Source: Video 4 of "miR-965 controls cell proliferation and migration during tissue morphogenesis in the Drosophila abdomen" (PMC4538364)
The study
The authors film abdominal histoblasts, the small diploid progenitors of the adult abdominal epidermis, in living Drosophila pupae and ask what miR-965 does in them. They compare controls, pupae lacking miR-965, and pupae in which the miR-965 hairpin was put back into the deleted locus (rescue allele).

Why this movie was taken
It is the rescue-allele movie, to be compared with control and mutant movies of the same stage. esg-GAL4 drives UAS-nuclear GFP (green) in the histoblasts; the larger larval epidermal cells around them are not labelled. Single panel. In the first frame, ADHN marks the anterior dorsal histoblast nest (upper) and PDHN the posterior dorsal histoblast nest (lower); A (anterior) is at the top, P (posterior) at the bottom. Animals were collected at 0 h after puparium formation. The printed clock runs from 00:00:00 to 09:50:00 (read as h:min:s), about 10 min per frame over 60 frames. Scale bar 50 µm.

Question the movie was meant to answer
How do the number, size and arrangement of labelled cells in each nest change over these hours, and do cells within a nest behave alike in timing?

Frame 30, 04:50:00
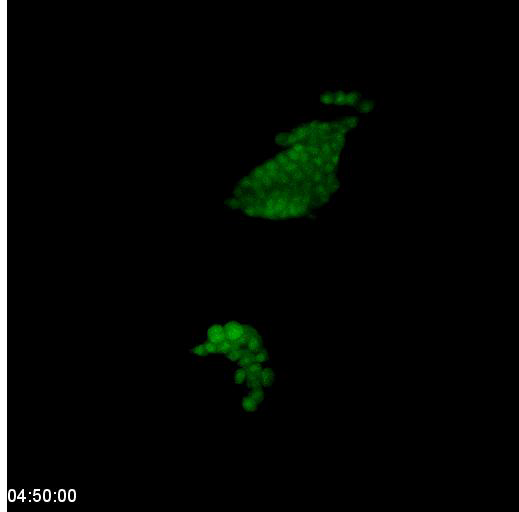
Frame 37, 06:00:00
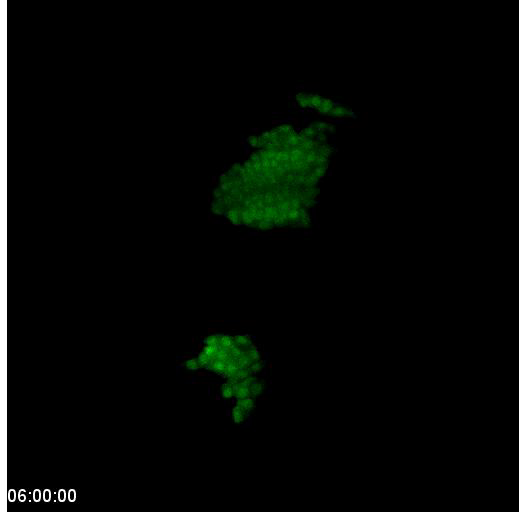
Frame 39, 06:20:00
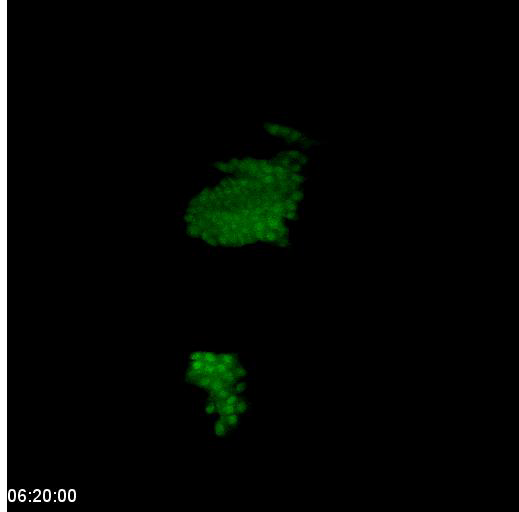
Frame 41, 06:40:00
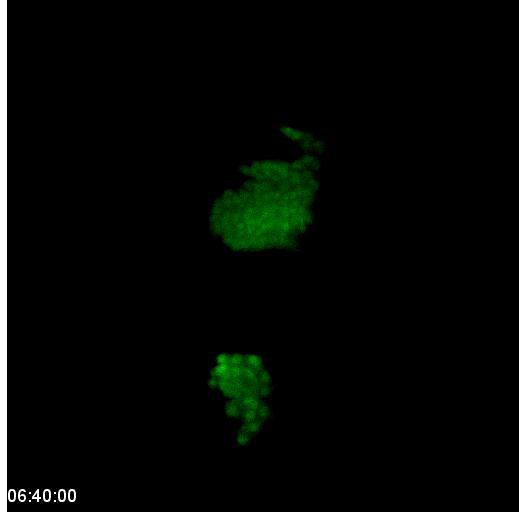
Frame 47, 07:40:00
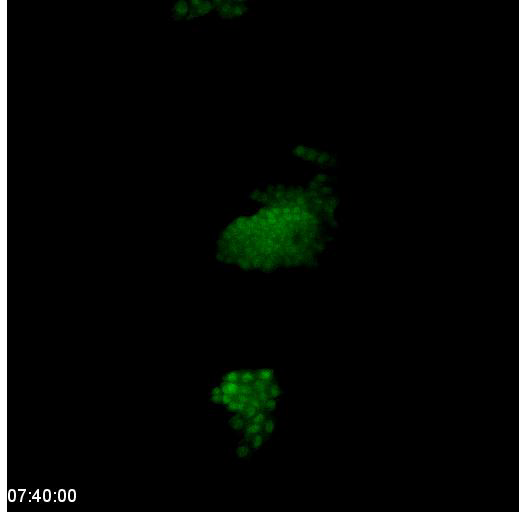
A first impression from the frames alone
Division order within the posterior nest reverses between the second and third rounds. In round two the outliers divide first (about 04:20-04:50) and two large anterior-edge cells divide last (04:50-05:10). In round three the anterior-edge cells round up first (from 08:10), while outlier nuclei remain distinct until 08:30 and the hindmost is two-lobed only by 08:50. The interval is thus roughly three hours at the anterior edge and nearly four in the outliers, so lengthening is not uniform. One guess is that cells that stayed larger keep more cytoplasm or maternal-like reserve per nucleus and slow less. Contact with nest neighbours is an alternative.

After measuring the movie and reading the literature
Division order scrambles but does not reverse
In one small group of fly skin progenitors, the back cells divided before the front-edge cells in one round, but in the next round two of four followed front cells went early and two went late, so the order became scrambled and did not reverse.

The tests that the proposed mechanism needs, cell volume at birth and contact marked by membranes, cannot be run on this nuclear-GFP projection. The test that could be run, order by cell, went against a full reversal. Outliers lead in 12 of 12 front-outlier pairs in round two, but front cells lead in only 6 of 12 in round three (4 front cells, 3 outliers). The order is lost and does not turn round.

In round two the outliers divide at 4:20-4:50 and the two large front cells split at 5:00-5:10. The last outliers lead these by only 10-20 min, and a lateral nest cell had already split at 4:00-4:10. In round three, edge-middle and edge-right round at 8:10 and have divided by about 8:40-8:50. Edge-left and inner-left wait until about 9:20-9:40. Two timed outliers divide at 8:40-8:50; the hindmost is two-lobed only at 9:20. A local contrast measure agrees for the front: it dips at 8:20-8:30 on the right and 8:50-9:20 on the left; it says nothing about the tail.

Intervals are 195, 205, 260 and 270 min at the front and 235, 248 and 267 min in outliers (means 232 and 250, permutation p = 0.26). Lengthening is thus uneven, but not cleanly by position. Front identities hold up in a registered track from frame 33 to frame 53; tail tracks fail and rest on the eye. The two fastest cells are both front cells, which counts against my reading. So does the large gap between the probable sisters edge-middle and edge-left, given that sisters correlate in the later phase.

No reversal is seen in 2 of 2 scorable movies, by eye. The control's upper cluster leads throughout and the mutant's most anterior cells are late twice. String-overexpressing Video 8 could not be scored.

The size idea is not supported. My width measure is unreliable, and published undersized histoblasts complete the three early cycles at normal speed. The ordinary explanation is the known loss of speed and synchrony by the third prepupal cycle as cyclin E runs out. The scatter is seen; its cause is not tested here.

The source paper calls the rescue synchronous and shows one still per mitosis, with no timing plot in the figures opened. What remains new is the timing of seven cells in one nest. A weak positional effect stays possible but unproven.

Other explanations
1. Larger cells keep more reserve and slow less (about 6%). Test needed: volume at birth against next interval; cannot be run with one blurred nuclear-GFP projection. For: cell B was wider when round (about 19 px against 15.5-16 px in four outliers), but the same measure gave 9.8 px for cell A, so it is unreliable. Against: 2 of 4 front cells are as slow as outliers; published PI3K-deficient histoblasts one-third to one-half normal size pass the three early cycles at normal speed.
2. Neighbour contact speeds the cycle, or position does (about 9%). Test needed: membrane marker or isolation; cannot be run. For: the two fastest cells are at the front edge and no followed outlier is that fast. Against: edge-left and inner-left also sit in the nest and are slow; p = 0.26.
3. Misidentified cells or focus change (about 5% for the whole pattern). For: drift, blur, loss of tail tracks. Against: front cells track from frame 33 to frame 53 and the contrast dip is local.
4. A rescue-allele effect: untestable with one rescue movie.

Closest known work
Nearest: PMC2672598 (passages opened). Same: same tissue and stage, three growthless cycles of about 2.5 h, metasynchronous, losing speed and synchrony by the third. Differs: no order of individual posterior-nest cells across rounds in the passages read.
PMC8967408 (passages opened): cleavage cycle about 2.7 h before 3 h, then slower; in the later phase no mother-daughter correlation, a sister correlation of 0.62 and no obvious spatial pattern. Differs: those correlations are not for this phase.
PMC10978805 (abstract opening only): embryo cleavage cycles lengthen differently between cells and become asynchronous.
PMC11151110 (abstract opening only): the larger human two-cell blastomere divides first; analogy only.
Left as new: only the per-cell timings of seven cells in one nest.

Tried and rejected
Template tracking of nine nuclei: merged or lost cells, not used. First registration-and-linking run gave no output and a second stopped with an error; the third worked for front cells but lost both hind cells and the right outlier. Half-maximum width: inconsistent, so size was not correlated with interval. Tail contrast: no dip, uninformative. Possible early third division of the lateral-left cell at frames 38-40 (6:10-6:30): coincides with fast drift and may be the cell beside its sister; not claimed. Repeated or spliced frames: no sign. Video 8: not scorable.

